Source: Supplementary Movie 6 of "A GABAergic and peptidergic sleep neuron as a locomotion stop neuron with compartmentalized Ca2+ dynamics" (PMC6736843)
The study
The authors use optogenetics, mutants and calcium imaging to ask what RIS, a single GABAergic and peptidergic neuron known for its role in sleep, does in awake, moving adult C. elegans.

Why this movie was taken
It is an example recording of spontaneous RIS activity, without photostimulation, in an animal moving undisturbed on an agar pad. Genotype is not stated for this clip; presumably the non-mutant imaging strain. Left half: red fluorescence, mainly mCherry in the pharyngeal terminal bulb, used for tracking. Right half: the same view in the green channel, with the calcium sensor GCaMP6s in RIS (brighter when calcium rises); unspecific gut fluorescence also appears. Both halves are false-coloured for intensity. Upper left inset: RIS from the GCaMP6s channel, cropped and rotated to a constant orientation. A motorised stage keeps the bulb centred, so travel of the worm is largely cancelled in the image. Recordings in the paper were 60 s with 30 ms exposure; this clip's playback speed is not stated, and no clock or scale bar is visible in the frames supplied.

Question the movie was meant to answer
Does calcium in RIS change while the animal moves freely, where in the neuron, and how does this relate to its movement?

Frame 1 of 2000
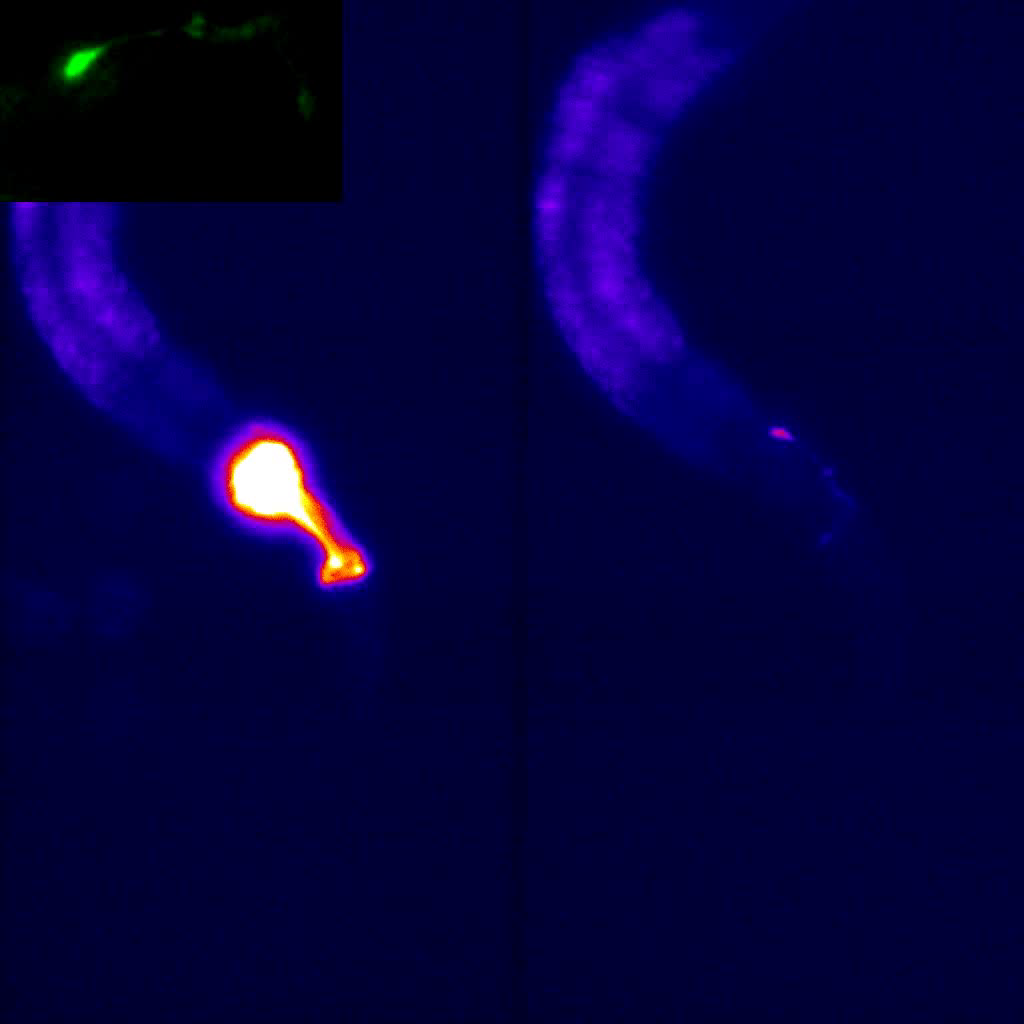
RIS is a single interneuron whose cell body lies beside the pharyngeal terminal bulb and sends one process forward into the nerve ring, the neuropil encircling the isthmus; between soma and ring the process carries a short side branch, which the authors treat as a compartment of its own. Other work shows that RIS releases GABA and FLP-11 neuropeptides, and that its depolarisation at sleep onset quiets the animal, mainly through FLP-11 (PMC4805538). Here the animal is awake, and the experiment asks whether RIS calcium also changes during ordinary crawling, whether soma, branch and nerve-ring process change together, and whether this accompanies slowing, stopping or reversing. Compartment matters because transmitter is released from the process, so calcium there could bear more directly on output than somatic calcium.

At this moment, RIS holds its clearest GCaMP6s signal in the soma, while the process shows only faint spots running forward and then turning across the isthmus. This is probably near baseline, but one frame cannot define a resting level, and soma volume also favours brightness. mCherry fills the terminal bulb and isthmus, placing the neuron anatomically. The intestine behind fluoresces in both channels, as expected for unspecific gut signal rather than calcium. The body is held in a deep curve, consistent with a crawling posture, though speed and direction cannot yet be judged.

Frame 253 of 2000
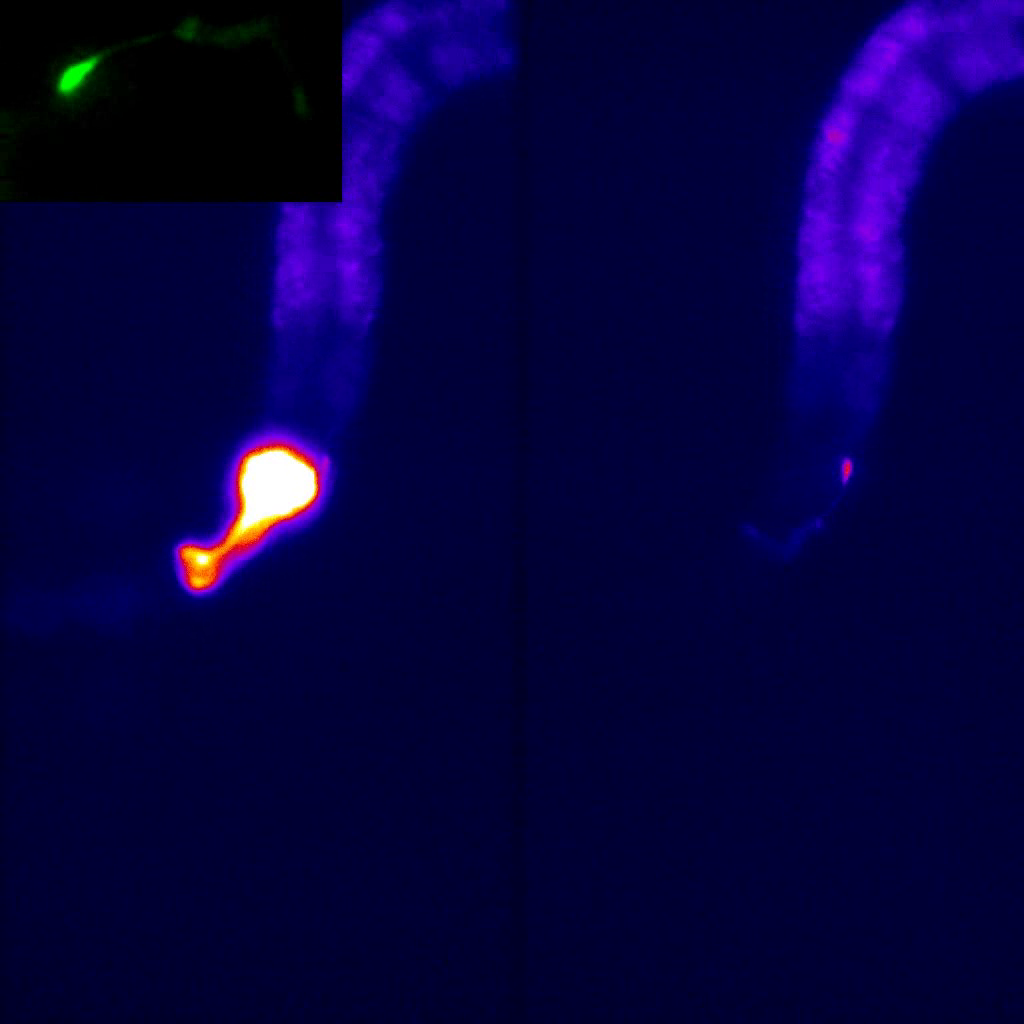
RIS has produced a transient calcium rise in an awake animal just as its forward crawl slowed almost to a stop. About midway through the interval, the nerve-ring process, including its far end, brightened from faint spots to a nearly continuous line, reaching about six times its starting signal in under a second (if frames are 30 ms apart), then faded in steps and is now close to its starting level. The side branch rose too, but less and later, and the soma gained only about a fifth. Posture is unlikely to explain this, because the animal held almost the same bend at the start, when the process was dim.

Probably, synaptic input in the ring depolarised the process and opened voltage-gated calcium channels there; its high surface-to-volume ratio would also make calcium rise more there than in the soma. Such calcium could support GABA or FLP-11 release, though release is not measured. The slow kinetics of GCaMP6s probably lengthen the decline.

Direction shows in the body itself: bends slide from head to tail, so the animal crawls forward. As calcium climbs, the head freezes and the bend barely creeps back for about a second; the wave then resumes in the same direction, without a reversal. Slowing and calcium begin together, so which leads is unresolved.

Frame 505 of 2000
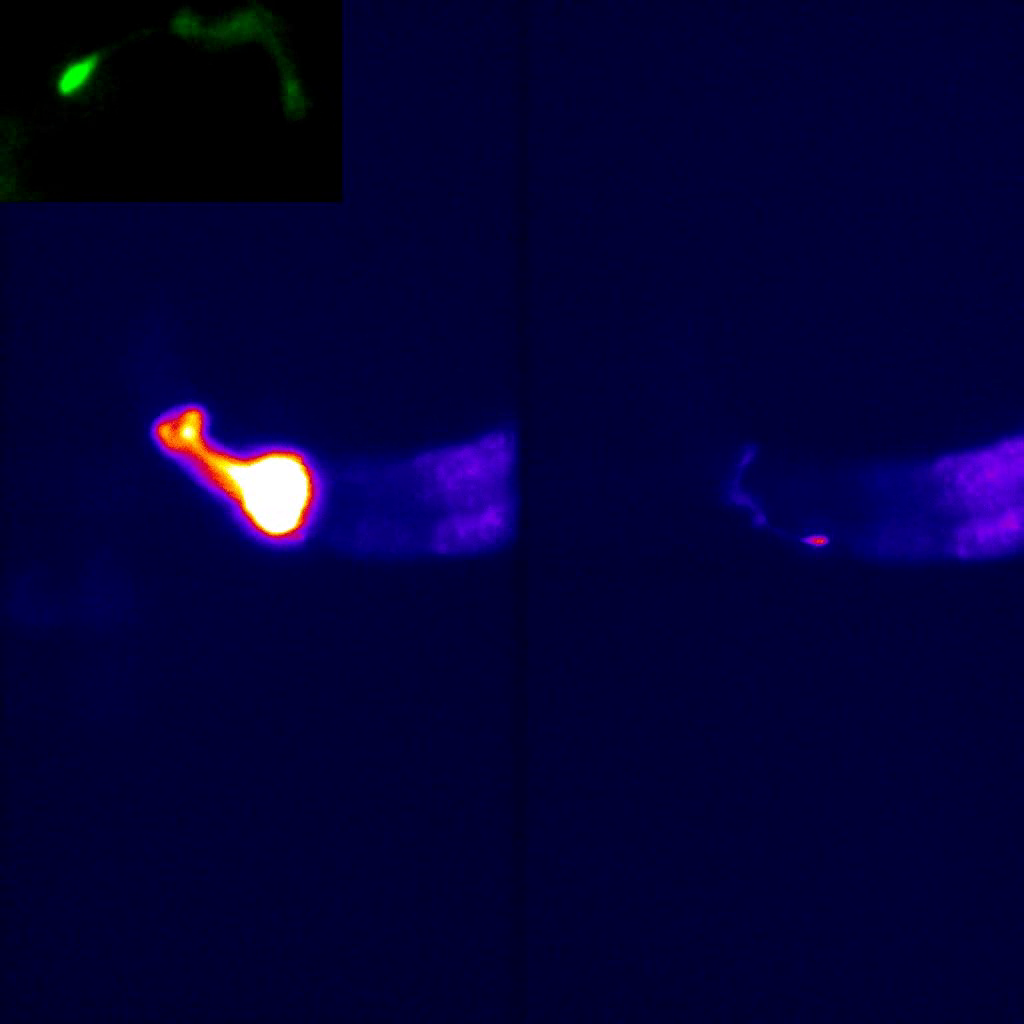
RIS has produced a second and larger calcium transient, this time as the animal stops, backs up briefly and then moves forward again. The nerve-ring process stayed faint through most of the interval, supporting the dim state as its baseline. It then brightened late and abruptly out to the far tip, about tenfold within half a second (if frames are 30 ms apart), and is now dimmer but still well above its starting level. The side branch brightened more slowly. The soma also rose, by about a third while the animal held still, so somatic calcium follows this event but understates it.

As the rise begins, the forward wave slips slightly backward and then halts. Head and neck hold one shape for about a second while calcium peaks, which excludes posture as the cause. With ring calcium falling but still high, the animal retraces its earlier bends in reverse for roughly half a second, pauses, and starts a new forward bend at the head.

Probably, circuits that end forward movement drive the process, where local calcium entry could support transmitter release that holds the pause; neither is measured. The halt and the rise begin within a frame or two of each other, so cause and consequence cannot be separated. Unlike the sustained depolarisation described in sleep, this calcium is already falling.

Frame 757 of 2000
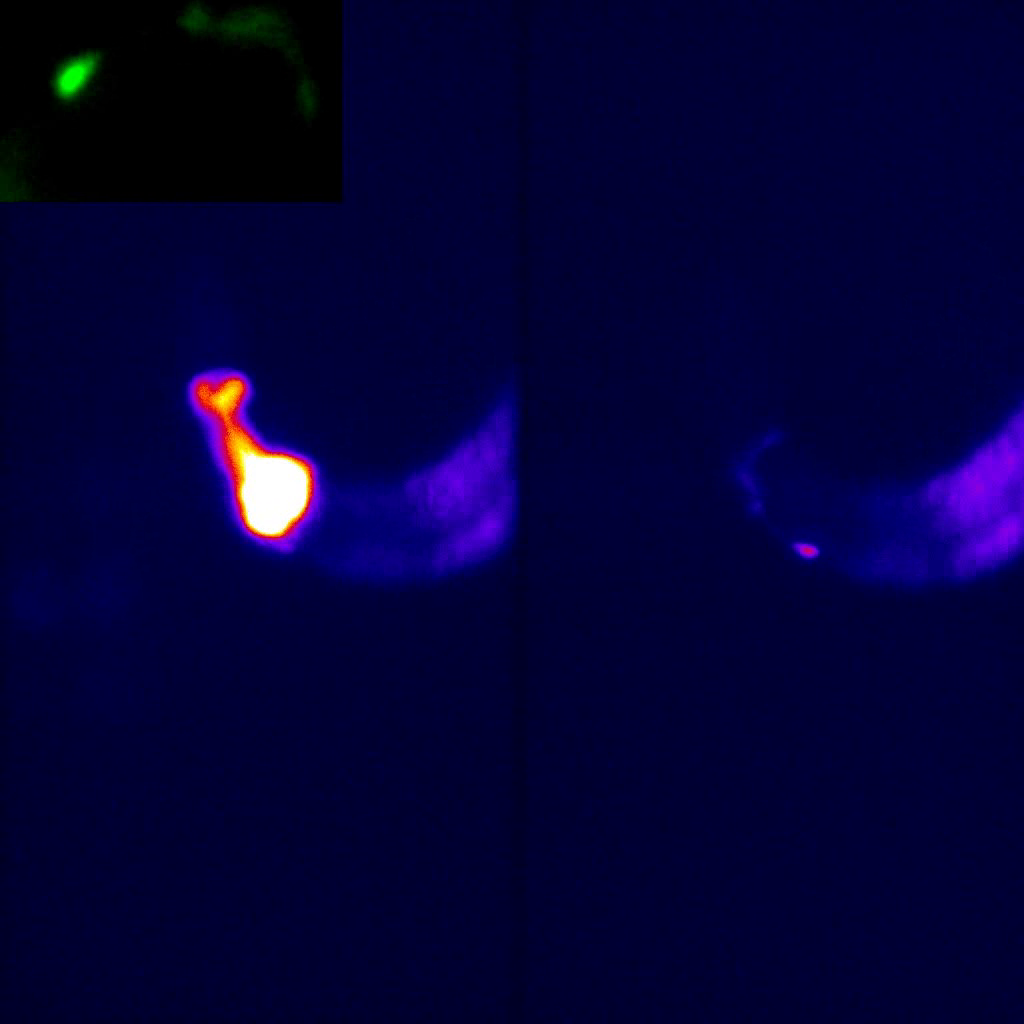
RIS lets the second calcium transient decay to baseline and later produces a third, smaller one in its nerve-ring process. The process fades to a faint trace over about the first three seconds (if frames are 30 ms apart). It then shows a weak, slow rise and fall, and late in the interval brightens within about a quarter of a second, out to the far tip, to a peak less than half that of the second transient. At the end it keeps about two thirds of that peak. The soma shows no matching rise, so a somatic recording would miss this event.

Movement and calcium are only loosely tied here. Near the trough the animal holds still for almost a second, yet the process stays dim, so a pause can occur without RIS activation. The animal then advances, as a speck on the agar sliding rearward past its head confirms. At the third transient the forward wave slows but neither stops nor reverses, and the head soon swings into a new bend.

Probably, the ring received a weaker or shorter excitatory input than before, opened fewer calcium channels, and was accompanied by slowing rather than a halt. The dissociation at the earlier pause suggests that RIS is one of several routes to stopping, or that only some kinds of stop recruit it. Wide head bends without transients still argue that RIS is not activated on every undulation.

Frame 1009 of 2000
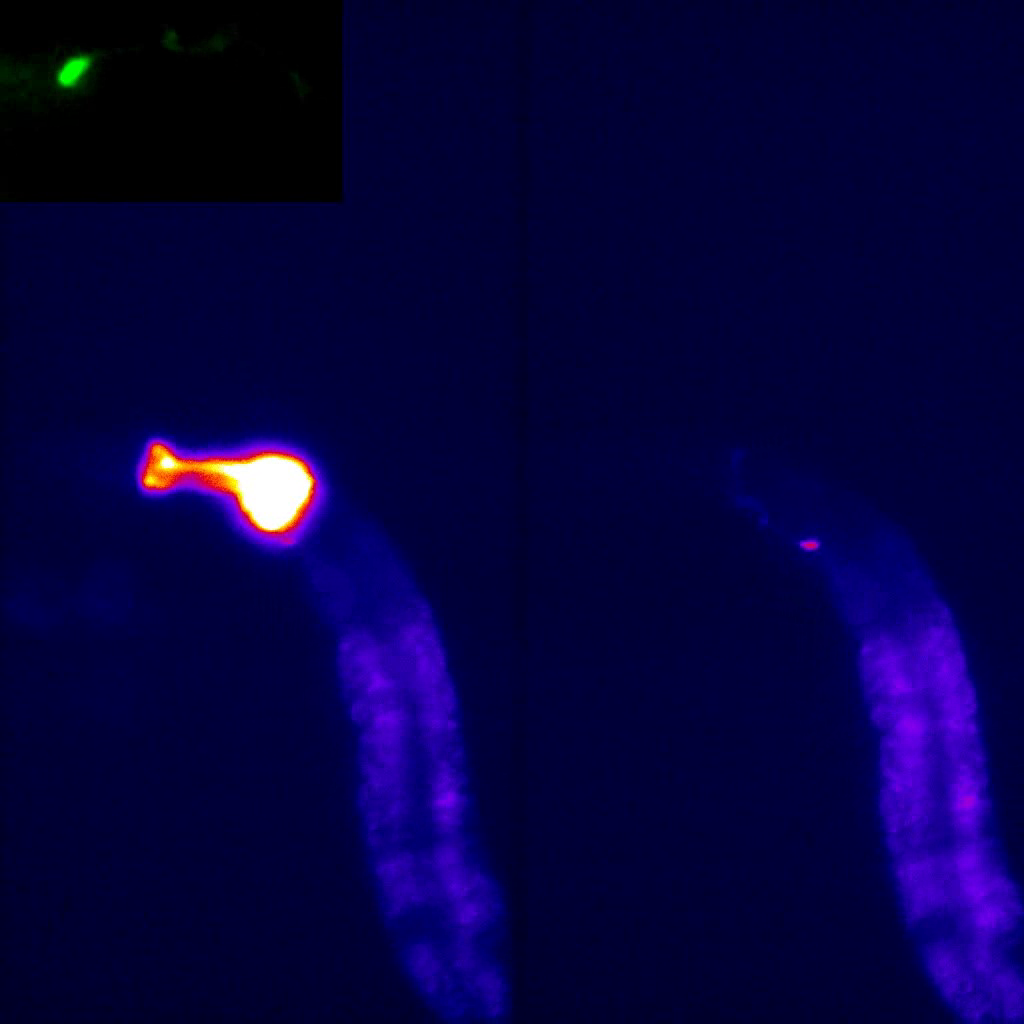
RIS finishes its third calcium transient and then stays quiet while the animal crawls forward, so movement alone is not enough to raise its calcium. The nerve-ring process starts well above baseline, fades over about two seconds (if frames are 30 ms apart) to a faint, broken trace, almost vanishes for a moment, and ends faint. The decay is probably calcium being cleared, with slow GCaMP6s unbinding; the near-disappearance followed by a slight return is more likely focus or angle. The soma stays the brightest part. Its signal goes up and down with the bends and drops somewhat late in the interval, so its level need not track calcium; it also reflects focus, volume and sensor content.

Bends form at the head and slide back along the intestine several times, the pattern of forward crawling, with only momentary slowing as the head changes direction. Similar postures recur with the process dim each time, which strengthens the view that RIS is not paced by the undulation cycle. Probably, the ring inputs that triggered the earlier transients are silent or opposed by inhibition, leaving calcium channels in the process mostly closed. This fits uninterrupted crawling, with little RIS output to slow it.

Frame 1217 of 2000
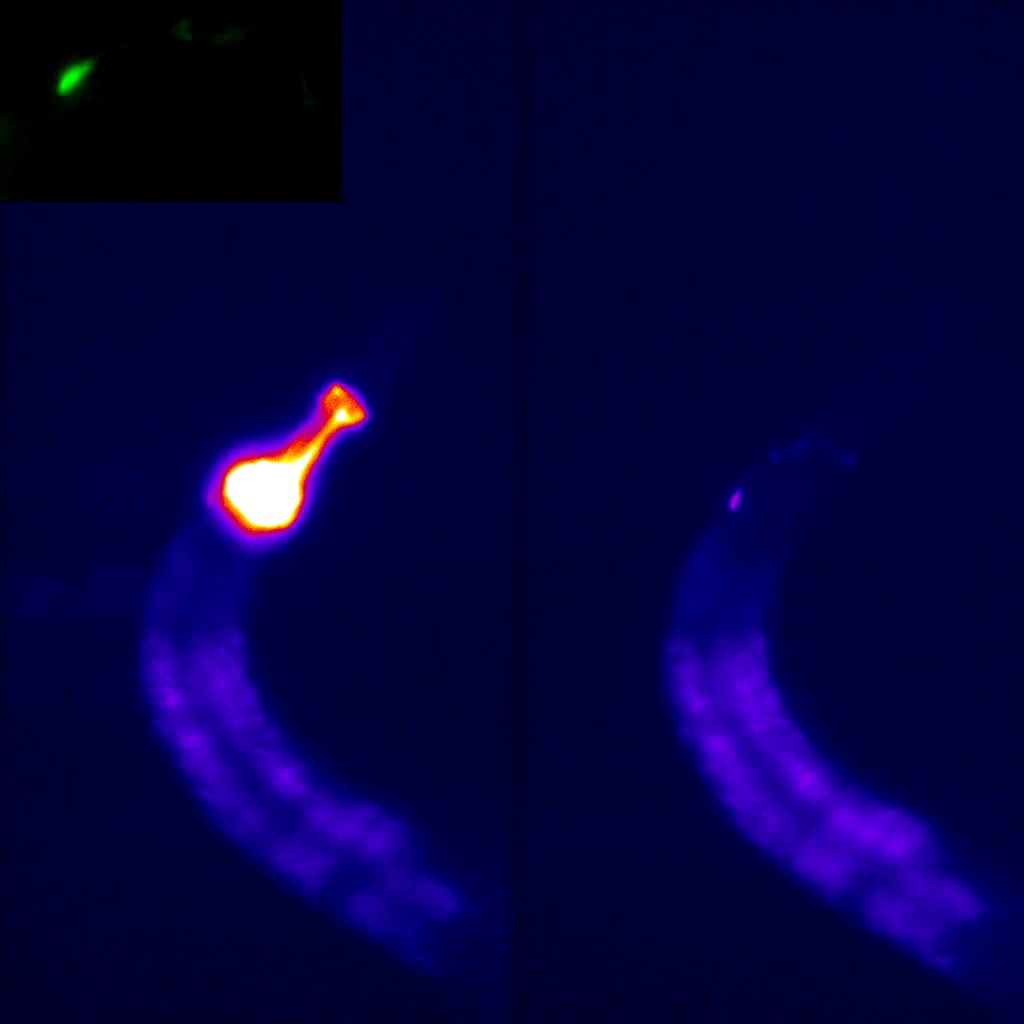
RIS produces a clear calcium transient of intermediate size in its nerve-ring process early in this interval, as the forward wave slows. The process brightens about sixfold within a quarter of a second (if frames are 30 ms apart), out to its far end, to a little under half the peak of the first transient. It loses half of this in about a second and a half and returns to a faint, broken trace. Head and neck hold nearly the same bend across the rise, so posture and focus are unlikely causes.

The bend behind the head creeps back only slowly for about a second around the rise, without a clear reversal; full head-to-tail waves then return while ring calcium is still falling. Probably, a weaker or shorter synaptic input opened fewer calcium channels than in the largest transients, suggesting that RIS responses are graded. Whether a rise of this size releases enough GABA or FLP-11 to slow the animal is unknown, and slowing starts slightly before the calcium, so RIS may follow it.

The soma brightens by only about a tenth, within its variation between bends, and ends about a third dimmer, perhaps through lower calcium, focus or bleaching. Once the process has faded, the animal keeps bending to both sides, again showing that undulation continues with RIS calcium low.

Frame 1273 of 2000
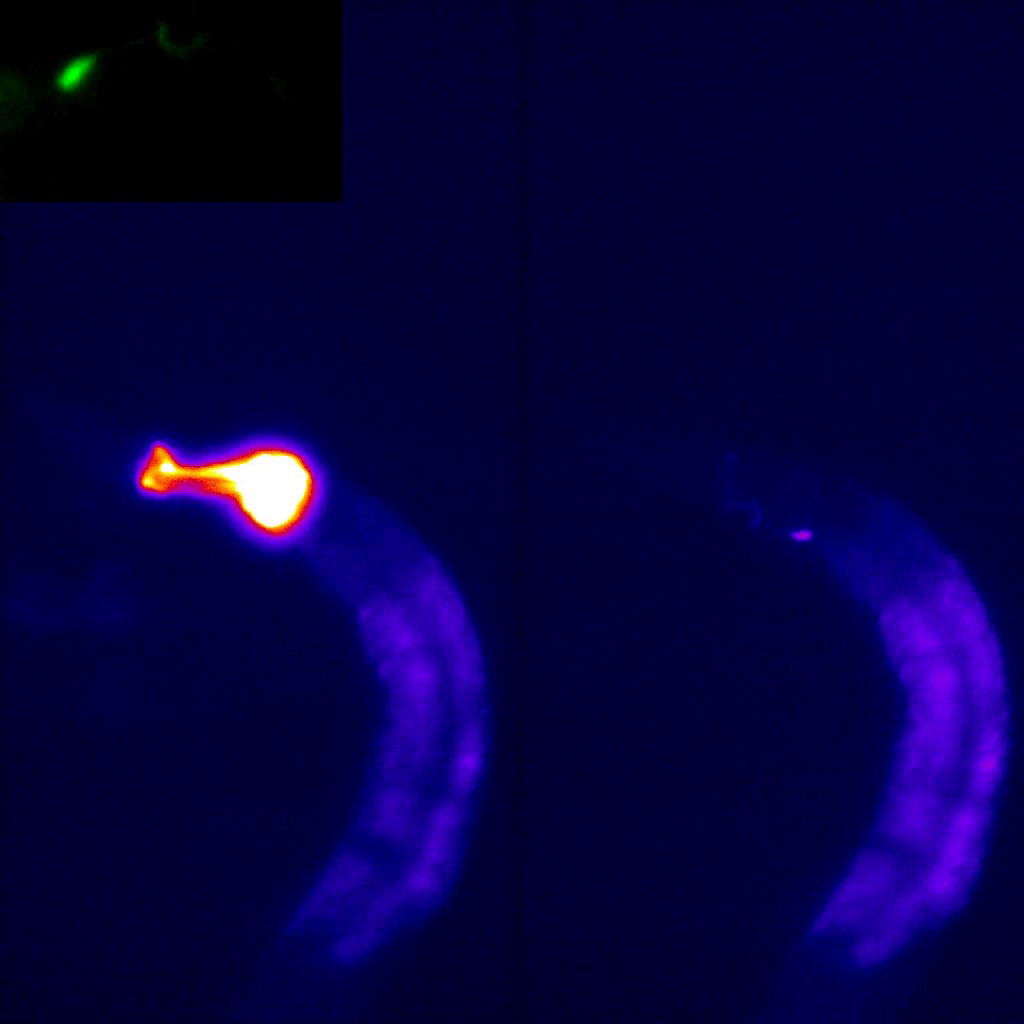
RIS stays quiet while the animal carries out uninterrupted forward crawling. The nerve-ring process remains a faint, broken trace and the soma hardly changes. A small hook of process, probably the short side branch where it leaves the main process, becomes clearer at the end; with no rise along the ring, this more likely reflects its angle or focus than calcium entry, though branch calcium alone cannot be excluded.

The body shows the mechanism of this crawl: the first bend slides back along the intestine and leaves the view while an opposite bend forms behind the head and follows it. In C. elegans, such head-to-tail waves drive forward movement. Known work attributes them to B-type motor neurons, which sense the bend ahead and excite the next muscles.

Low RIS calcium during a complete head swing fits a neuron not required for routine forward propulsion. Probably, its activating inputs are silent, leaving little RIS-driven inhibition to interrupt the wave.

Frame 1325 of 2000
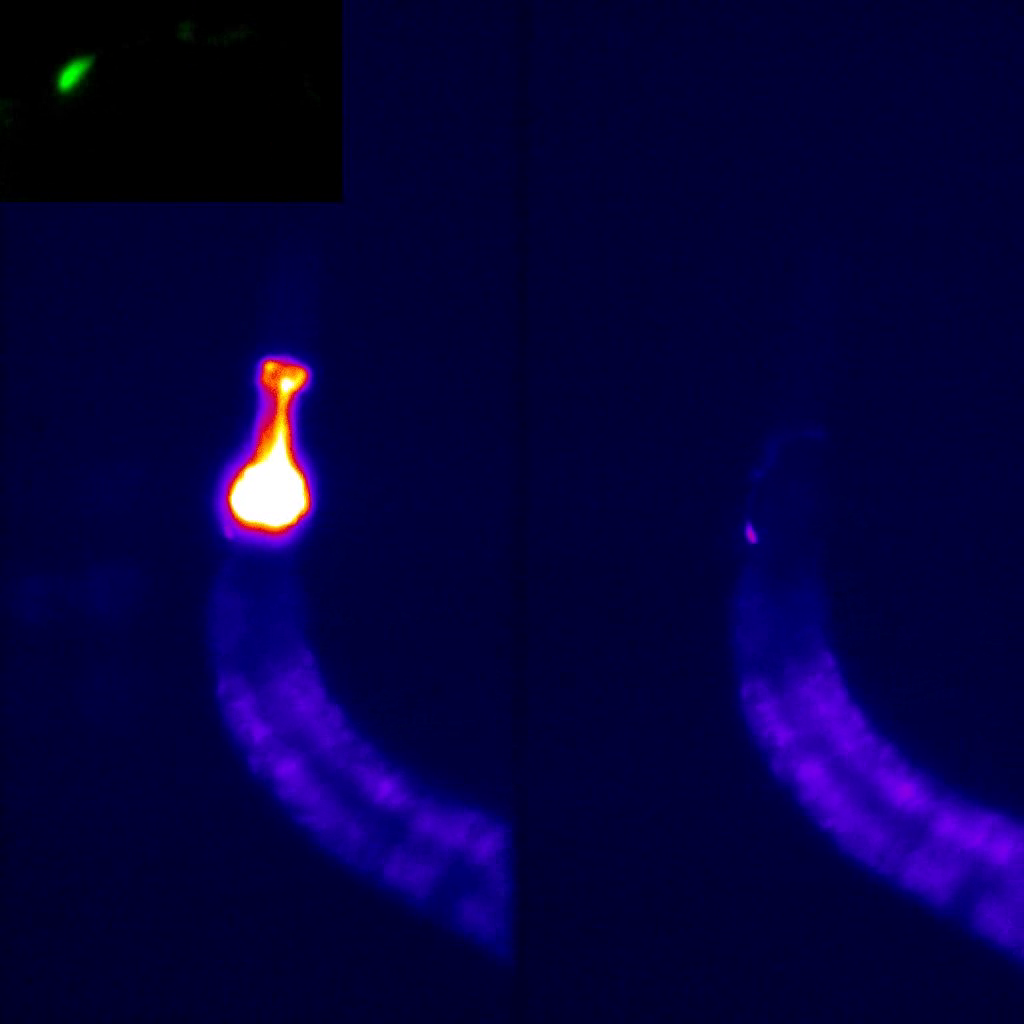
RIS remains at baseline through another forward bend, as the animal switches from flexing toward one side of its body to flexing toward the other. The new bend starts at the nose, then turns the isthmus and terminal bulb, and finally moves onto the anterior intestine while the head holds its new heading. Head motor neurons such as SMD and RMD, known from other work to drive head bending, probably started it.

The RIS soma lies on the inside of the first bend and the outside of the second, yet its GCaMP6s signal barely changes. The nerve-ring process stays faint in both, arguing against RIS simply reporting which side is contracted. The small hook seen earlier is lost without any wider fall, supporting a change in angle or focus rather than local calcium. RIS probably receives little activating input during this smooth advance.

